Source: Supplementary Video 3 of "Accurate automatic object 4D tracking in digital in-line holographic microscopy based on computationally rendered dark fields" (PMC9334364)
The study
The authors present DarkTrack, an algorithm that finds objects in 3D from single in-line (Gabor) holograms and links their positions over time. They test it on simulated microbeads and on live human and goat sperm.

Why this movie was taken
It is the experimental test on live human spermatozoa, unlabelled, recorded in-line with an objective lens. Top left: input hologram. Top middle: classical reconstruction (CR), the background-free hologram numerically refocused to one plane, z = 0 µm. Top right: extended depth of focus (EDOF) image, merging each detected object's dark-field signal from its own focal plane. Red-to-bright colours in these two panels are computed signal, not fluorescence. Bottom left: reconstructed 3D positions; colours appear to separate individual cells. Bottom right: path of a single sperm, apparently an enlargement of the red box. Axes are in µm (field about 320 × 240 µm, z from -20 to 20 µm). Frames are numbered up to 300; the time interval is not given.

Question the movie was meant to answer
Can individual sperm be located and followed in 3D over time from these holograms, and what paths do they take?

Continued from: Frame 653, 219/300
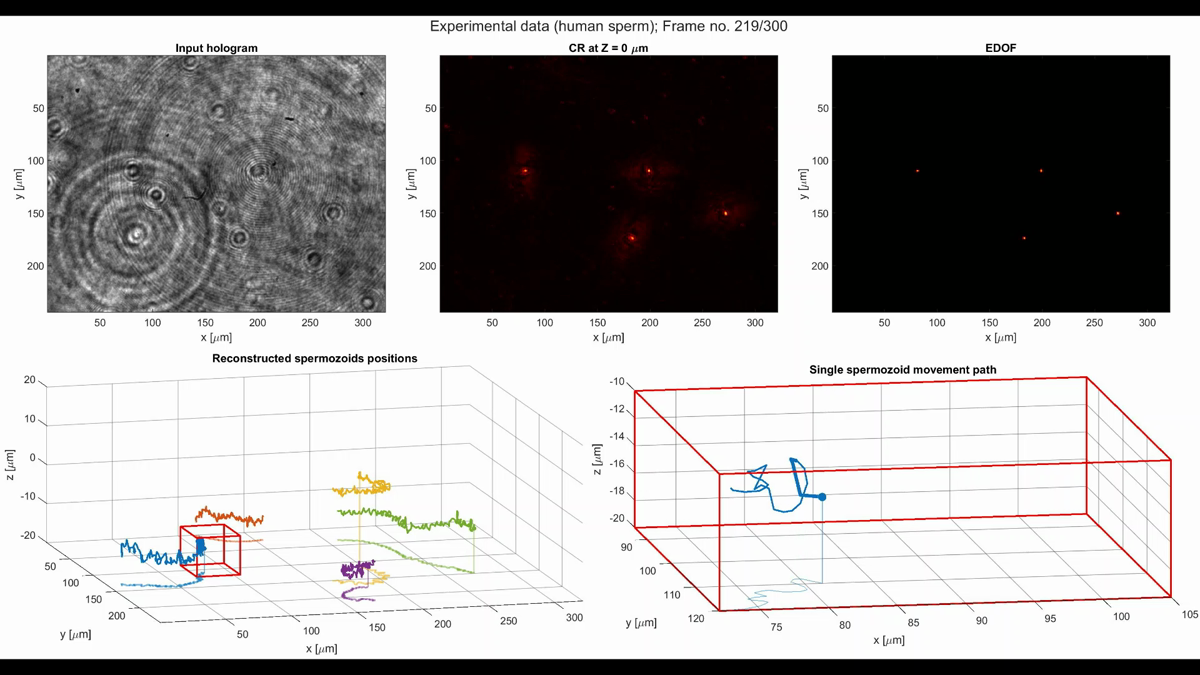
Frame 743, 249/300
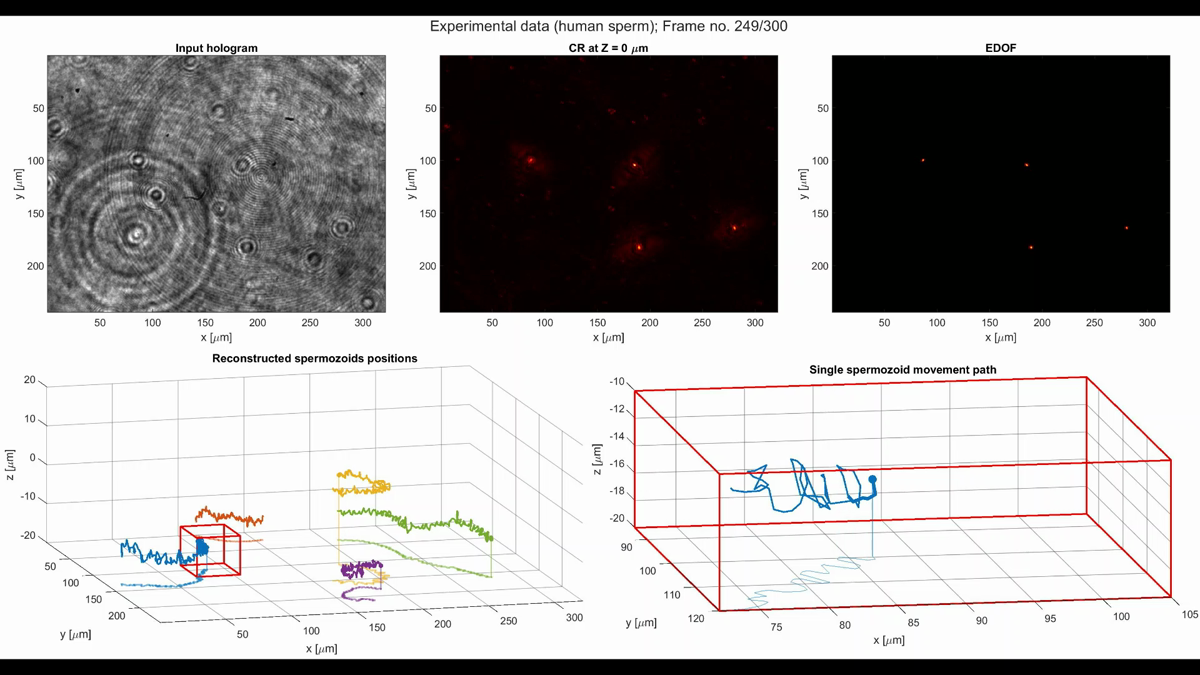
The low-x sperm now swims along a much more regular, coil-like path, the best evidence yet for a repeating three-dimensional stroke. Its head adds about three similar loops in 30 frames, near the earlier nine-frame rhythm, while the cell gains about 11 µm, chiefly toward lower y. The head rises and falls about 2-3 µm around a mean near z = -14 µm, and each fall keeps a fixed timing relative to the sideways swing. A steady out-of-plane beat, probably with the head rolling, would lay down such loops, whereas random axial error would not stay locked to the swing. The loops are flattened and tilted, about twice as long as wide, so a helical ribbon or a twisting zigzag both remain possible, and handedness cannot be read from this view.

The central cell turns further, gaining about 15 µm mostly toward lower x, and still yaws widely, its halo turning with the head. The fastest cell gains about 16 µm near its earlier rate while sinking about 2 µm. The fourth gains about 11 µm and its heading swings round toward higher y, so its path is becoming a loop.

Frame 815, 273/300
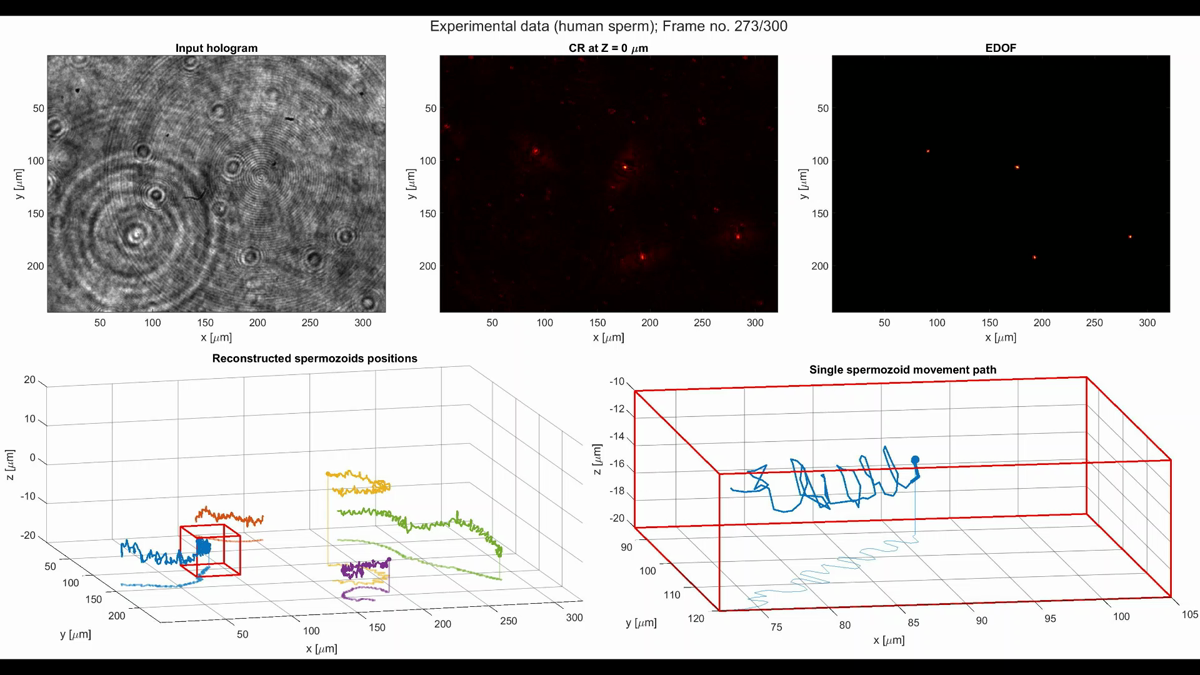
The low-x sperm keeps its three-dimensional stroke going, adding about two more loops in 24 frames as it gains roughly 10 µm, mainly toward lower y. The cadence is about ten frames per loop, close to before, so a rhythmic beat still looks more likely than tracking noise. The newest loops are narrow, about a third as wide as long, with the head nearly retracing its line down from the latest peak, and their in-plane shadow is a smooth serpentine. This favours a flattened swing over a round helix. In other work human sperm heads wiggle within a twisted ribbon as the cell rolls (PMC8249298), and this path could be a stretch of one. A twisting zigzag is not excluded.

The former fastest cell loses its lead, gaining only about 9 µm toward higher y, with some x. It sinks about 3 µm over the same frames, to near z = -14 µm, the level at which the low-x cell swims, so a nearby lower surface may slow it; a change in beat is the alternative. The central cell also slows to about 9 µm, toward lower x, with smaller swings than before. The fourth gains about 10 µm toward higher y with small sideways swings, continuing its loop. Its halo ends mostly across its course, as a halo set by the head's long axis would.

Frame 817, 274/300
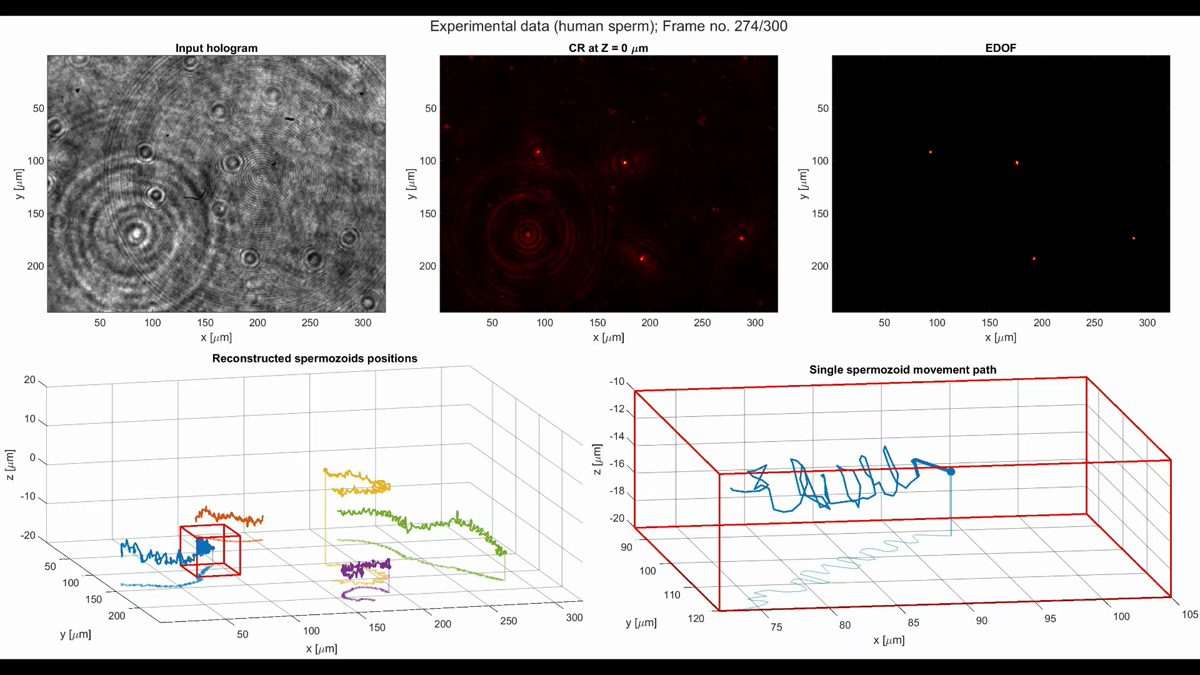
The sperm heads all move unusually far at once, which points to skipped frames rather than to a change in swimming. The low-x head takes one long, nearly straight step, roughly 2 µm toward higher x and 1 µm toward higher y while losing about 1 µm in depth, several frames' worth of its usual net progress, so its expected return swing may have happened unrecorded.

The central cell shifts about 4 µm toward lower y as its halo turns abruptly across its former line, and the former fastest cell gains 3-4 µm, mostly toward higher x. The fourth moves only about 1 µm, still twice its usual step. Such different displacements, with stationary objects in place, exclude stage drift. The same kind of shared jump has occurred several times before in this recording, so a sudden change in beating is not supported here.

The large ringed object stays in place but is no longer fully removed as background. Its scattering or the illumination probably changed; it is not a newly arrived swimmer.

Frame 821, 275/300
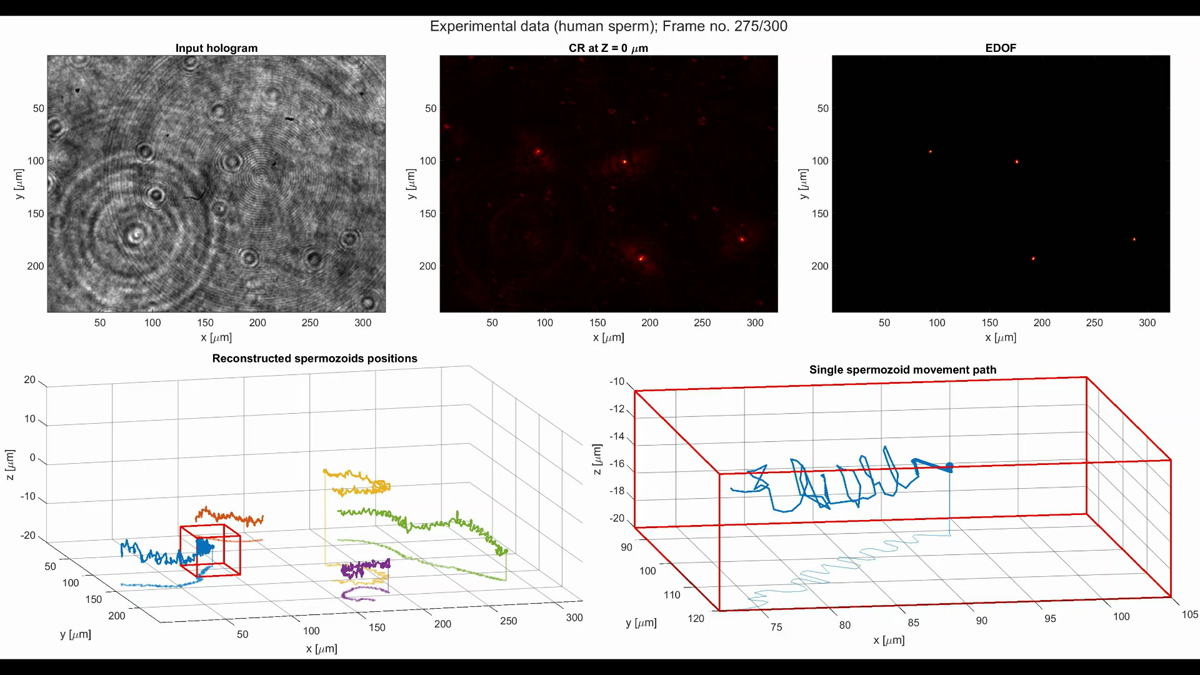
The sperm return to small steps, so their flagella probably did not change beat together one frame earlier. The low-x head shifts only about half a micrometre, slightly up or toward lower y in the oblique view; its awaited return swing has not appeared. The central cell and the fourth move about 1 µm or less, and the former fastest cell about 1-2 µm, mainly toward higher y. Such steps could belong to different phases of each cell's stroke, and they fit skipped frames before the last view better than a shared burst of swimming. One step cannot show whether the low-x cell will resume looping.

The halos around all four heads look fuller at once, more likely a reconstruction effect than four tails bending in unison. The large stationary object is again mostly removed as background although its rings persist in the hologram. The last note's suggestion that its own scattering changed is therefore weakened; a brief illumination or background-subtraction mismatch is likelier.

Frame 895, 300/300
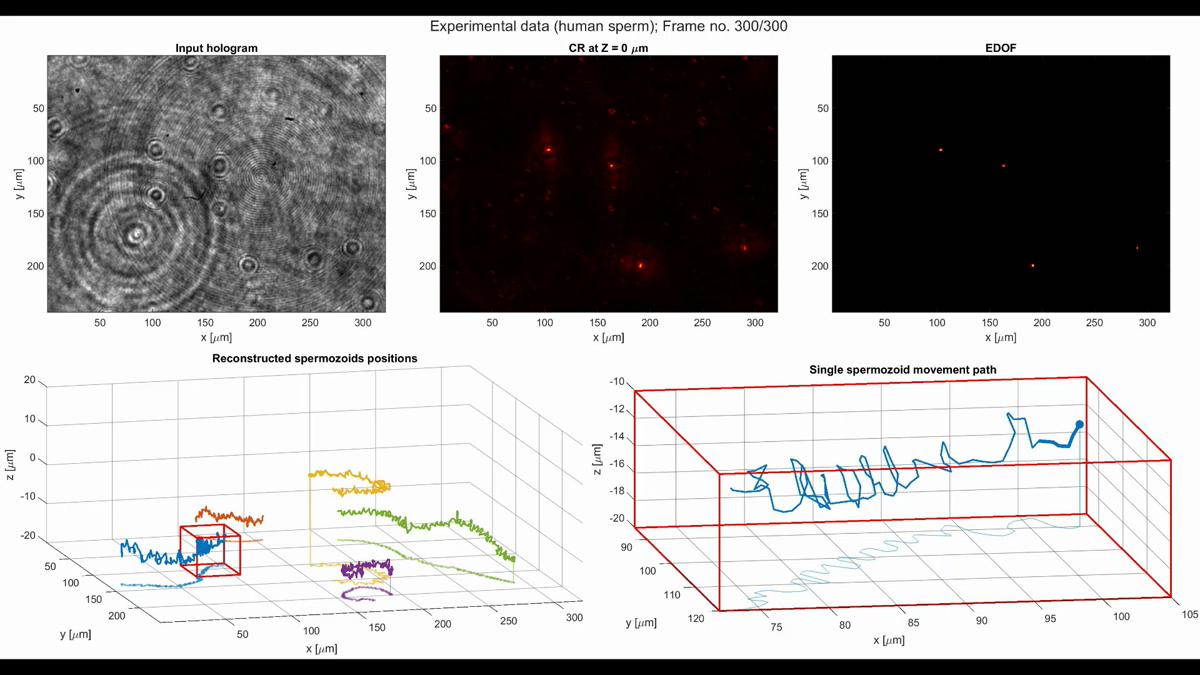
The low-x sperm resumes its looping, but with a wider and slower swing. Its head now goes about 5-6 µm from side to side, roughly twice the width before frame 274, and one swing takes about 12-14 frames instead of nine or ten. Depth still rises and falls with the sideways motion, by about 2-3 µm, with high points near frames 278, 289 and 300, so the stroke remains three-dimensional. The break reported at frame 274 was therefore probably skipped frames, not an end to the stroke. The cell gains about 10 µm, as before, but now mainly toward higher x. A larger, slower bend in the flagellum could both widen the head's yaw and turn the cell; the viewing angle adds to the stretched look of the path.

The central cell speeds up again, gaining about 13 µm, mostly toward lower x, and its wide yaw returns. Its halo soon settles across this course. The former fastest cell remains slow, gaining about 9 µm toward higher y near z = -14 µm, and the fourth advances about 6 µm toward higher y. All four are still swimming at the end, so their paths differ mainly in steering and wobble.

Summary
Human sperm swim by flagellar beating; in other work, dynein-driven microtubule sliding produces the waves. Here each head wobbles about a slower forward path. Five cells are detected at frame 2, four low in the volume and one near z = +3 to +4 µm, and each holds its own course while untracked objects stay put. The cell starting near x = 210 µm travels fastest, bending toward higher y; it climbs about 4 µm between frames 141 and 201, then sinks back to about z = -14 µm and slows after about frame 249. The central cell yaws about 6 µm from side to side every 14-22 frames, against 7-10 frames and 1-4 µm in the others, on a path that curves round by more than half a turn. The fourth cell curves the opposite way. The low-y cell leaves the field after frame 183. The low-x cell enters the box by frame 195, lays down flattened three-dimensional loops every nine or ten frames until frame 273, then swings more widely and slowly to frame 300. All four remaining cells are still swimming at the end. Tails were never clearly resolved, so beating is inferred from head motion. Halos lie across each course and rock with the head, so they probably report head orientation.

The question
Largely yes. Individual sperm can be located and followed: four tracks run throughout, a fifth until its cell leaves, and two cells that come within about 46 µm near frame 166 stay about 12 µm apart in depth and are never confused. The averaged paths are gently arcing or strongly curved, with head wobble superimposed. Frames 219-273 show best that one path is three-dimensional, probably a flattened ribbon like the twisted ribbons described for human sperm (PMC8249298), although a twisting zigzag remains possible. Depth swings of 2-3 µm are not far above the depth errors of about 0.4-2 µm shown at sampled moments for the study's simulated bead, but their fixed timing relative to the sideways swing supports them. About ten times, for example at frames 12, 160, 176 and 274, all or most cells jump at once, so recorded frames were probably skipped; no time interval gives true speeds, and five cells are too few to say how common each path is.

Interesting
First, the fourth sperm turns through about 240° on a loop roughly 37 µm across, staying mostly near z = -14 µm after its early descent, while the central cell, about 17 µm higher, turns about 220° the opposite way on a loop about 60 µm across. Asymmetric beats or opposite nearby surfaces could cause this. In mouse, sperm that do not roll circle in opposite senses depending on which face of the head is up (PMC4354980). I am confident of the curves, not the cause; locating the chamber walls and resolving head face would test it.

Second, the low-x cell's swing doubles in width and slows by about a third after frame 273 as it turns toward higher x. Its beat has probably changed, although skipped frames blur the moment. Confidence is moderate; faster holography resolving head orientation and tail together would test it.

Third, the central cell's yaw is the widest and slowest in the field throughout. A slower, larger-amplitude beat could explain it, perhaps calcium-linked as in hyperactivation, but a longer or defective flagellum or freedom from a surface could too. I am confident of the rhythm, not the cause; tail imaging with a calcium indicator would test it.

